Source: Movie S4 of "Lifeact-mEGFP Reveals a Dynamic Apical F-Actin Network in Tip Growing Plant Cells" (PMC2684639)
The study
The authors express Lifeact-mEGFP, a 17-amino-acid yeast peptide fused to a green fluorescent protein, as a live-cell probe for actin in tip-growing plant cells: protonemata of the moss Physcomitrella patens and pollen tubes of lily and tobacco.

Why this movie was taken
Conventional laser scanning confocal imaging scans only one or two frames per second, which blurs fast changes, so the authors used a spinning disc confocal on moss. The movie shows the cell cortex at the tip region of one growing caulonemal cell (a protonemal filament cell type) stably expressing Lifeact-mEGFP; no drug treatment is mentioned. There is one greyscale panel; brightness is Lifeact-mEGFP signal, which marks actin filaments but also binds unpolymerised actin, giving diffuse signal. One frame every 2 s, 61 frames, with a clock printed from 0 to 120 sec. A 100x objective was used; no scale bar is given for this movie. The frames do not label which side is the extreme tip.

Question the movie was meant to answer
How does the cortical actin near the tip of a growing moss cell behave over seconds to two minutes?

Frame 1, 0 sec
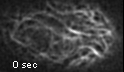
The caulonemal cell extends by tip growth: secretory vesicles deliver membrane and wall material to its dome-shaped apex, while turgor stretches the new wall. Work in moss shows that this growth needs actin, with formins elongating filaments, profilin supplying monomers, ADF/cofilin helping to disassemble old filaments, and myosin XI supporting polarised growth. Lifeact-mEGFP reports the actin lying just beneath the plasma membrane, and imaging every 2 s asks whether this cortical array is a lasting scaffold or is continually rebuilt and rearranged.

At the start, the cell holds an irregular cortical meshwork rather than tidy parallel cables. Curved strands run in many directions, cross and merge, and a few are several times brighter than their neighbours, such as an arc in mid-cortex and another near the lower flank; these are probably bundles, since single filaments should be dimmer. Actin is denser toward one end, which may be the extreme tip, though the frame does not establish this. Toward the other end, thinner strands curve around a large, weakly labelled area, perhaps skirting an organelle pressed near the cortex. In other caulonemal cells chloroplasts are absent from the first 9–15 µm behind the apex and large vacuoles are rare there [PMC3476433], so either would fit only if this area lies far enough back. The haze between strands could be unpolymerised actin bound by the probe, or filaments too fine or out of focus to resolve. One frame cannot reveal growth or turnover.

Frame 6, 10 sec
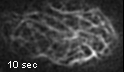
The cortical actin is being rearranged within seconds, so this meshwork is not a fixed scaffold, although individual bundles can outlast the finer strands around them. The bright arc nearest the lower flank keeps its shape for about 8 s. A neighbouring bundle along that flank brightens meanwhile, and by 10 s the two meet at a bright junction while the arc's rear arm has faded. The other bright arc shortens and forks with an adjacent strand, then dims. On the opposite flank, patchy actin becomes one long continuous strand.

Strands being pulled together and bundled, perhaps by crosslinkers or myosin, could explain the merging. Severing and depolymerisation could explain the losses, though strands leaving the thin focal plane would also fade. The strands bordering the weakly labelled area partly disappear and a faint mesh now crosses it, which weakens the idea of an organelle steadily pressed there. Tip extension is not measurable, as expected over 10 s.

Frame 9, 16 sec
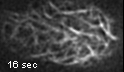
The cell is building new cortical bundles while older ones lose actin, so the brightest sites shift within 6 s. Near the margin of the denser end, patchy actin resolves by 12 s into two nearly parallel strands; the inner one then brightens, and by 16 s it is a thick bundle joined by its neighbour in a Y. This looks like existing filaments zippering together, probably held by crosslinkers, although new polymerisation could add to the signal. Mid-cortex, a long continuous strand becomes clear at 14 s, and 2 s later one segment is much brighter than the rest, so filaments are probably bundling locally along it.

The junction on the lower flank proves temporary. Its curved arm straightens by 14 s, perhaps because myosin pulled it or a bend was released, and the junction and flank bundle then dim. The long strand on the opposite flank largely persists, so lifetimes differ between neighbouring bundles. Focal drift alone would hardly produce such opposite changes side by side.

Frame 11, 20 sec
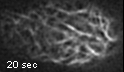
The cell keeps its strongest bundles but changes their connections and shapes, so a bundle can outlast its junctions. The arm on the lower flank separates from the flank bundle by 18 s, stays bright, and by 20 s reaches beyond the old junction with a curved end. Loss of crosslinks or severing could have freed it. Polymerisation, sliding, or bundling onto a faint neighbouring filament could each explain the added length, since no mark on the actin separates them.

The mid-cortex bundle brightens along more of its length, consistent with filaments joining it, and a short separate piece lies beyond its forward end by 20 s. The Y-shaped bundle near the denser end is thick and nearly straight at 18 s, then dims and curves by 20 s while its inner branch becomes patchy. The curving suggests buckling or release of tension, perhaps involving myosin. The finer rear strands are largely replaced by others, so turnover or movement through the focal plane looks faster there than in the bundles.

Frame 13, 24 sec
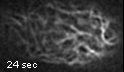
The cell strengthens one bundle while dismantling another a short distance away, so gain and loss of actin are controlled locally. The Y-shaped bundle at the denser end's margin brightens again by 22 s and bends into a smooth hook by 24 s, so its dimming at 20 s was not the start of its loss. At 22 s a strand from the lower flank meets its bend, but that link is gone 2 s later. The deepening curve suggests buckling under compression, or pulling by myosin or attached neighbours; bending along the curved cortex could contribute.

The mid-cortex bundle dims and loses its rear portion, and the short piece ahead of it fades, fitting severing, unbundling or movement out of focus. The lower-flank arm stays bright and gains a rear connection, forming an angular bend. The opposite-flank strand straightens, probably as tension along it changes. Fine strands at the rear become clearer, again in a new arrangement.

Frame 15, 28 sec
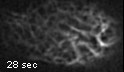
The cell dismantles one of its longer-lived cortical bundles while building a new one, so even the stronger bundles are temporary. The opposite-flank strand, present since about 10 s, is lost by 26 s; a thinner diagonal strand now runs inward from that flank and is fragmentary by 28 s. The old strand may have detached at its forward end and swung inward, or been severed while another strand appeared.

Near the lower flank, a short bright piece at 26 s becomes a long strand joining the flank bundle by 28 s. Rapid polymerisation, sliding, bundling onto dim filaments or entry into focus could explain this. The neighbouring arm dims but keeps its bend.

The hook near the denser end shifts rearward and sharpens into a corner by 28 s, where a faint strand meets it. That favours local pulling, perhaps by myosin or the attached strand, over smooth buckling alone. The mid-cortex bundle survives, straighter and frayed at its forward end, suggesting partial unbundling.

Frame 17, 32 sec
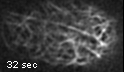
The cell is joining separate bundles into a longer one, so its actin array is reorganised by reconnection as well as by gain and loss. The mid-cortex bundle, frayed at its forward end at 28 s, reaches the hook's corner by 30 s. By 32 s it and the hook's lower limb form a nearly continuous line, with a fainter extension rearward. The limb already lay almost parallel to the bundle, so crosslinkers could zip their overlapping ends together, with polymerisation or sliding closing the gap. The hook's far arm fades as its other arm persists as a branch; straightening across this junction suggests tension, perhaps from myosin.

The lower-flank arm loses its bent rear part but brightens at its forward end, leaving a short straight rod. Severing or unbundling could explain the loss, while the bright end may be an attachment site or overlapping filaments. The newer strand beside it survives but bends, and its rear end now joins a curved neighbour.

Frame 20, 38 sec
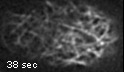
The cell keeps its newly joined bundle for only a few seconds before thinning and partly disconnecting it, so reconnecting bundles does not produce a lasting cable. Through 36 s the mid-cortex bundle still runs into the hook's lower limb, with a bright segment along it. By 38 s it is dimmer and beaded, its forward part curves into the side branch, and the limb's bright end remains as a nearly separate spot. Severing or unbundling, perhaps by ADF/cofilin or loss of crosslinkers, fits this, although a slight focal shift could contribute. A fainter strand now runs rearward from near that spot and another toward the denser end's margin.

The spot barely moves while its connections change. The lower-flank rod's forward end also stays put as the rod thickens, then becomes patchy and gains a short second arm. This supports attachment sites or persistent crossings. Farther back, a long transverse strand at 36 s is mostly gone 2 s later, so individual fine strands can be lost or leave focus within seconds. Over these 6 s, however, the rear pattern as a whole changes only about as much as the bundle-rich denser end.

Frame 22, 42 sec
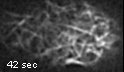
The cell breaks the mid-cortex bundle near its forward end while thickening another along the lower flank. Through 40 s the bundle still curves into the side branch and their junction brightens. By 42 s a narrow gap separates a straight rear piece, now meeting a short cross-strand, from a bright V left at the old junction. Such a sharp, local gap fits severing, perhaps by ADF/cofilin, or the parting of overlapping ends. The pieces barely recoil, so the bundle was probably under little tension or held by its neighbours.

The lower-flank bundle becomes shorter and much brighter at its rear end, consistent with filaments gathering there. Just inward, one strand dims at 40 s, then two converge on nearly the same point by 42 s, while the nearby spot and the rod's forward end also hold position. This strengthens the case for lasting attachment or crossing sites among changing strands. Meanwhile, the strand running rearward from the spot fragments, and a longer one appears toward the lower rear.

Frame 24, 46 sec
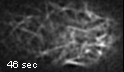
The cell dismantles the middle of the lower-flank rod but keeps actin at its ends, so one bundle becomes two compact foci. By 44 s its centre has thinned into a faint arch while the forward end brightens, and by 46 s both former ends are bright, with little between them. Severing and disassembly of the shaft fit this, with the ends perhaps protected by crosslinkers or cortical attachment; contraction is less likely because the foci stay far apart.

The mid-cortex bundle loses its rear extension and its cross-strand by 44 s, leaving a blunt forward end. Two seconds later that end meets a different strand angled toward the opposite flank, so a broken bundle can gain a new partner quickly. The V briefly fuses with the neighbouring spot, then separates as a short rod.

Along the opposite flank, patchy actin becomes a continuous strand, probably by bundling. At the rear, one diagonal strand persists throughout, so not every fine strand turns over within seconds.

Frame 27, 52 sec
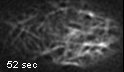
The cell builds a thick cortical bundle from a long-lived actin spot near the denser end while the mid-cortex bundle falls apart nearby. A faint strand behind the spot becomes a continuous bright line by 48 s, and by 52 s it is a thick bundle, bright at both ends. The spot hardly moves, so it may be an attachment or nucleation site. The strand was already there, so added filaments and crosslinking explain the thickening better than elongation alone. The neighbouring rod, left from the V, blurs and disappears by 50 s; it may have joined this bundle or disassembled.

The mid-cortex bundle's new partnership is brief: both strands become patchy by 50 s, leaving a diffuse patch and short fragments, consistent with unbundling or severing. The two foci from the former rod persist through 50 s, then dim and spread; the rear one joins a strand running toward the lower flank, so such foci can be reused. At the rear, the diagonal strand still persists as finer neighbours change.

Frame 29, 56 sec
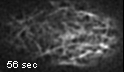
The cell thins its newest thick bundle within 4 s while gathering actin into a neighbouring one, again showing local control. By 54 s the thick bundle's middle dims and its rear end arches toward the lower flank. By 56 s the rear half is a thin strand, continuous with the long strand from the lower rear. Unbundling fits better than complete severing because a strand remains; its filaments may have zipped onto the other strand. The forward end stays bright and nearly fixed, strengthening the case for an anchored or nucleating site.

The two foci left from the lower-flank rod brighten again in nearly the same places, so their dimming at 52 s was not their loss. A zigzag strand links them by 54 s; the rear one then becomes the end of a bright, straight rod, while the link to the forward focus fades. Bundling of faint strands already there probably built this rod. On the opposite flank, a bright spot spreads into a smoother strand.

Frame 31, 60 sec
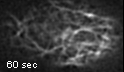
The cell condenses diffuse actin into a curved bundle within about 2 s. At 58 s the patch left by the mid-cortex bundle borders a weakly labelled oval. By 60 s a bright arch lines the oval's edge on the opposite-flank side. Because hazy actin already lay there, crosslinking of fine filaments explains the arch better than growth of one long filament. Its curve may follow an organelle pressed against the cortex, or reflect bending of the bundle; the unlabelled interior cannot decide.

The long-lived spot at the forward end of the thick bundle dims by 58 s as a short segment behind it brightens, and both are weaker by 60 s, so even this putative anchor is temporary. The lower-flank rod becomes patchy, though its neighbouring forward focus persists. On the opposite flank, actin concentrates into a spot along a strand that swaps its inward-bending rear part for one angled outward, then straightens. At the rear, the long-lived diagonal is gone from its former line by 58–60 s. A steeper strand lies beside that line and joins the lower-rear strand in a continuous V; it may be the old strand swung round or a replacement.

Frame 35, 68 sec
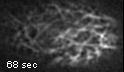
The cell gathers separate actin foci near the denser end into one connected structure while its weakly labelled oval is reshaped. Bright spots near that margin link into a transverse bundle by 66 s; by 68 s it has two strong junctions, one with a short arm pointing outward. Crosslinking of nearby filaments, with some polymerisation, probably builds it. The lower-flank focus beside it keeps nearly the same position throughout, so one site can stay bright while its neighbours are reconnected.

The arch becomes patchy by 64 s, and the oval goes from broad dome to lens, then shrinks as a strand crosses its forward side. Such rapid reshaping weakens the idea of a rigid organelle setting its outline; it looks more like a gap between moving bundles.

The opposite-flank strand is continuous at 62 s, but by 68 s its rear half is gone and another strand curves inward there, much as at 26 s. Detachment and swinging, or severing and replacement, remain possible. The rear V loosens at its apex from 64 s, and its steep diagonal arm becomes faint and fragmentary.

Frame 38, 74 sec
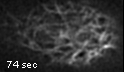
The cell assembles an arched bundle over the weakly labelled oval and takes it apart within about 4 s. By 70 s short strands along the oval's opposite-flank side form one arch reaching the transverse bundle; by 72 s its crown has a gap while both arms remain, fitting local severing or parting of overlapped filaments. At 74 s the signal drops by about a fifth across both ends of the cell and outside it too, so that step is an imaging change and not actin loss. The oval remains in nearly the same place, partly reviving the idea of an organelle beneath it.

The transverse bundle also loses its middle: one junction becomes an oblique rod, while the other persists as a bright spot. Behind the oval, actin condenses into a compact focus by 70 s, then spreads into a star-shaped patch by 74 s, suggesting reversible crosslinking. At the lower flank, a V's forward arm bows, then straightens into near alignment with a segment bordering the oval, probably under tension. The opposite-flank bundle breaks into a mesh, but the inward strand there persists.

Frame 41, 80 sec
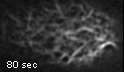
The cell bends one bundle while joining and straightening another nearby, so forces on its actin differ over short distances. At the denser end's margin, the persistent bright spot lengthens into a thick bundle by 76 s, then bows until it is a steep arch at 80 s. Its ends do not draw together as it bows, and its visible contour grows by at least a sixth from 76 to 80 s. Squeezing a bundle of fixed length would bring its ends closer, so length was probably added, by polymerisation, sliding or recruitment of nearby filaments between attached ends; sideways pulling by myosin could also help.

On the lower flank, the aligned segments become one straight rod by 78 s, probably by bundling across the gap, then thin by 80 s while still reaching the oval.

The arch over the oval re-forms by 76 s, becomes patchy, and is smooth again at 80 s. Rebuilding in the same place suggests a lasting guide, perhaps an organelle or surviving fine filaments. The oblique rod beside it condenses into a spot, then becomes a short rod in a new orientation. The opposite flank's inward strand persists, while the rear's curved strand gives way to straighter ones.

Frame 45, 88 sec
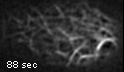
The cell enlarges the arch at its denser end's margin while condensing neighbouring haze into a second bundle. The arch's crown moves inward and its rear limb lengthens and steepens through 88 s, widening the poorly labelled space beneath. Buckling at constant length cannot explain this: the visible contour grows by roughly 15–30% after 80 s while its ends do not draw together. Polymerisation, sliding or recruitment of nearby filaments therefore probably adds length between the ends. An unlabelled organelle pushing the bundle is also possible.

Beside it on the lower flank, patchy actin becomes bright segments by 84 s, a continuous strand by 86 s and a sharp, bent rod meeting the arch's rear foot at 88 s, consistent with crosslinking. The older straight rod bows, then forks at its forward end, suggesting partial unbundling or a new crossing.

The arch over the oval breaks up by 82 s and is gone by 84 s, with mesh replacing the oval, so any guide there was not lasting. Behind it, an oblique rod becomes part of a three-way junction. The opposite flank's inward strand persists, and a long diagonal strand appears farther back by 84 s.

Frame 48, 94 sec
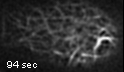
The cell stops enlarging the arch near the denser end and instead thickens it: its crown and rear foot move little, but its Lifeact-mEGFP signal becomes stronger and broader, especially by 94 s. Added filaments and crosslinking are therefore likelier than further elongation. Its smooth curve sharpens into a shoulder where side strands meet it, and the limb below kinks by 94 s. This favours local pulling, perhaps by myosin or the attached strands, over an organelle pressing evenly from beneath.

Actin beside the shoulder forms a peaked strand by 90 s. From mid-cortex, one arm of the former three-way junction reaches the shoulder by 92 s, then becomes patchy. The bent rod at the arch's foot breaks up at 92 s and is straight by 94 s, now crossing the foot, so that junction outlasts the rod's shape.

Farther back on the lower flank, a strand joins the older rod by 90 s but separates by 94 s, perhaps through severing. The long rear diagonal persists as it bends.

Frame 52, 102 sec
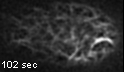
The cell smooths its large arch and then strips actin from the rear limb while keeping the crown, so even its strongest bundle is remodelled piece by piece. The kink in the limb is gone by 96 s, as the peaked strand beside the shoulder gives way to a diffuse patch; losing that attachment probably relaxed the bend. The crown briefly peaks at 98 s, then rounds. By 102 s the limb is thin and its foot has crept rearward into haze, fitting unbundling there. The rod crossing the foot also breaks up, so that junction was temporary too.

On the lower flank, the older rod persists and rejoins the strand behind it in a V by 102 s, while its forward end extends faintly inward, perhaps by bundling with fine filaments. The long rear diagonal straightens and brightens until 98 s, then becomes thin and patchy by 102 s, through unbundling, severing or a slight loss of focus; its line can still be traced. On the opposite flank, the long-lived inward strand fades and is lost by 102 s. Nearer the denser end, a separate curved strand now meets one running along that flank.

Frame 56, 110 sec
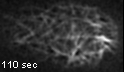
The cell dismantles its large arch from the rear, by severing, unbundling or both. The thinning limb loses contact with its foot by 106 s, leaving a free rear end as the arch flattens, which suggests that the foot had helped hold the curve. By 108 s the bundle has split into a steep forward rod, a short bright segment and a dim trailing fragment. ADF/cofilin could cut it this way, although purified fascin-crosslinked bundles fragment more slowly under cofilin than single filaments [PMC10949937], so failed crosslinks between overlapping filaments are as likely. The two bright pieces touch again by 110 s as one short, bent bundle, so breakage can be followed by rejoining within seconds. The trailing fragment is gone.

Beside it, short parallel strands toward the opposite flank merge into one bundle with a thin rearward extension, probably by crosslinking. The lower-flank rod survives, crossing another strand at 106 s and forking inward by 110 s. At the rear, the long diagonal is clear again along nearly its old line at 104 s, so its earlier thinning had left filaments in place or was partly focal; by 106 s little but a bright spot remains of it. Two other rear strands converge into a new chevron.

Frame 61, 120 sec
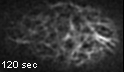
The cell turns the remnant of its large arch into a fan of roughly parallel bundles at the denser end. The rejoined pieces are partly apart again by 112 s, so that repair was brief. A strand beside them brightens into a second prong, and by 114 s the two converge at their rear. By 120 s their shared base joins a diagonal strand from the opposite-flank side, making a longer bundle. Crosslinking of existing filaments probably explains this, with polymerisation possibly adding signal.

The neighbouring merged bundle breaks into two foci by 116 s, then forms a rod again along nearly the same line by 118 s. The older lower-flank rod does much the same: it is two separate patches at 116 s, a continuous rod along nearly the same line at 118 s, and still partly bright at 120 s. Faint filaments probably persisted in both gaps, so a bundle can break up visibly without losing its track. The rear chevron loses its apex by 114 s.

Over two minutes, the denser end stays enriched while its bundles form, bend, join and break within seconds. Lifeact-mEGFP thus reveals a continually remodelled array, although this movie cannot separate severing from unbundling or identify the forces.

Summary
The caulonemal cell keeps its cortical actin as a continually remodelled meshwork, which Lifeact-mEGFP shows as bright bundles among fainter strands and haze. At 0 s curved bundles already cross at many angles. By 28 s the cell has lost the long strand on one flank and formed a hook near the denser end. The mid-cortex bundle joins this hook by 32 s, breaks from it by 42 s and falls apart by 50 s. A thick bundle forms at a long-lived spot by 52 s and thins within 4 s. From 76 s another bundle bows into an arch, which enlarges until 88 s and thickens by 94 s. It is stripped from its rear by 102 s and splits by 108 s; its remnant then contributes to a fan of bundles by 120 s. Crosslinking, polymerisation, severing and myosin pulling probably share this work, but none is labelled. The denser end remains enriched, about 2.3–3 times the rear after background subtraction, while its bundles change.

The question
The movie answers this clearly as a description: the cortical actin is a disordered, highly dynamic array in which bundles brighten, bend, join and break over seconds. The similarity of the actin pattern to itself falls to about half within 8 s and a quarter within 20 s, at much the same pace at both ends. Some parts last far longer. The forward part of the lower-flank arc seen at 0 s can be followed to 28 s, and its bright forward end stays within a small area until about 68 s; a later lower-flank rod can be followed from about 76 s to the end, breaking and re-forming on the way. The best series are 28–42 s (joining, then breaking), 76–94 s (bending and enlargement) and 102–110 s (dismantling and brief rejoining). It answers mechanism only partly: polymerisation, sliding and bundling can look alike, as can severing, unbundling and small focal shifts. It cannot link these changes to growth: the front boundary of the actin does not advance measurably in two minutes, and there is no scale bar. In the study's scanning confocal movie of a caulonemal cell the tip advanced only about 0.7 µm in 160 s, with actin concentrated at its apex; this supports, without proving, that the denser end here is the tip.

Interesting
First, bundles sometimes broke between foci that held position (42–56 s), or re-formed along the same line (116–118 s). These may be cortical anchors or nucleation sites, or simply crossings; confidence is low to moderate. Image Lifeact with a tagged formin and a membrane marker, and bleach the foci to track new actin.

Second, the arch lengthened as it bowed (76–88 s) although its ends did not draw together, then thickened without much lengthening. Bending a bundle of constant length cannot do this, so length was probably added; growth between anchors, sliding, recruitment or myosin pulling could act. An organelle beneath is less certain, and if this is the tip a chloroplast is unlikely, since chloroplasts are absent from the first 9–15 µm of caulonemal apices [PMC3476433]. Compare myosin XI- or formin-depleted cells, cut arches with a laser, and label membranes and organelles.

Third, the denser end stayed enriched although its bundles turned over, while the rear held mostly finer strands that changed at a similar rate. Enrichment may therefore reflect more polymerisation or bundling and need not mean slower turnover; confidence is moderate, since cortical curvature and focus also affect signal. Mark the apex, image in three dimensions with cytosolic and second actin reporters, and compare filament turnover between regions, with and without ADF/cofilin depletion.

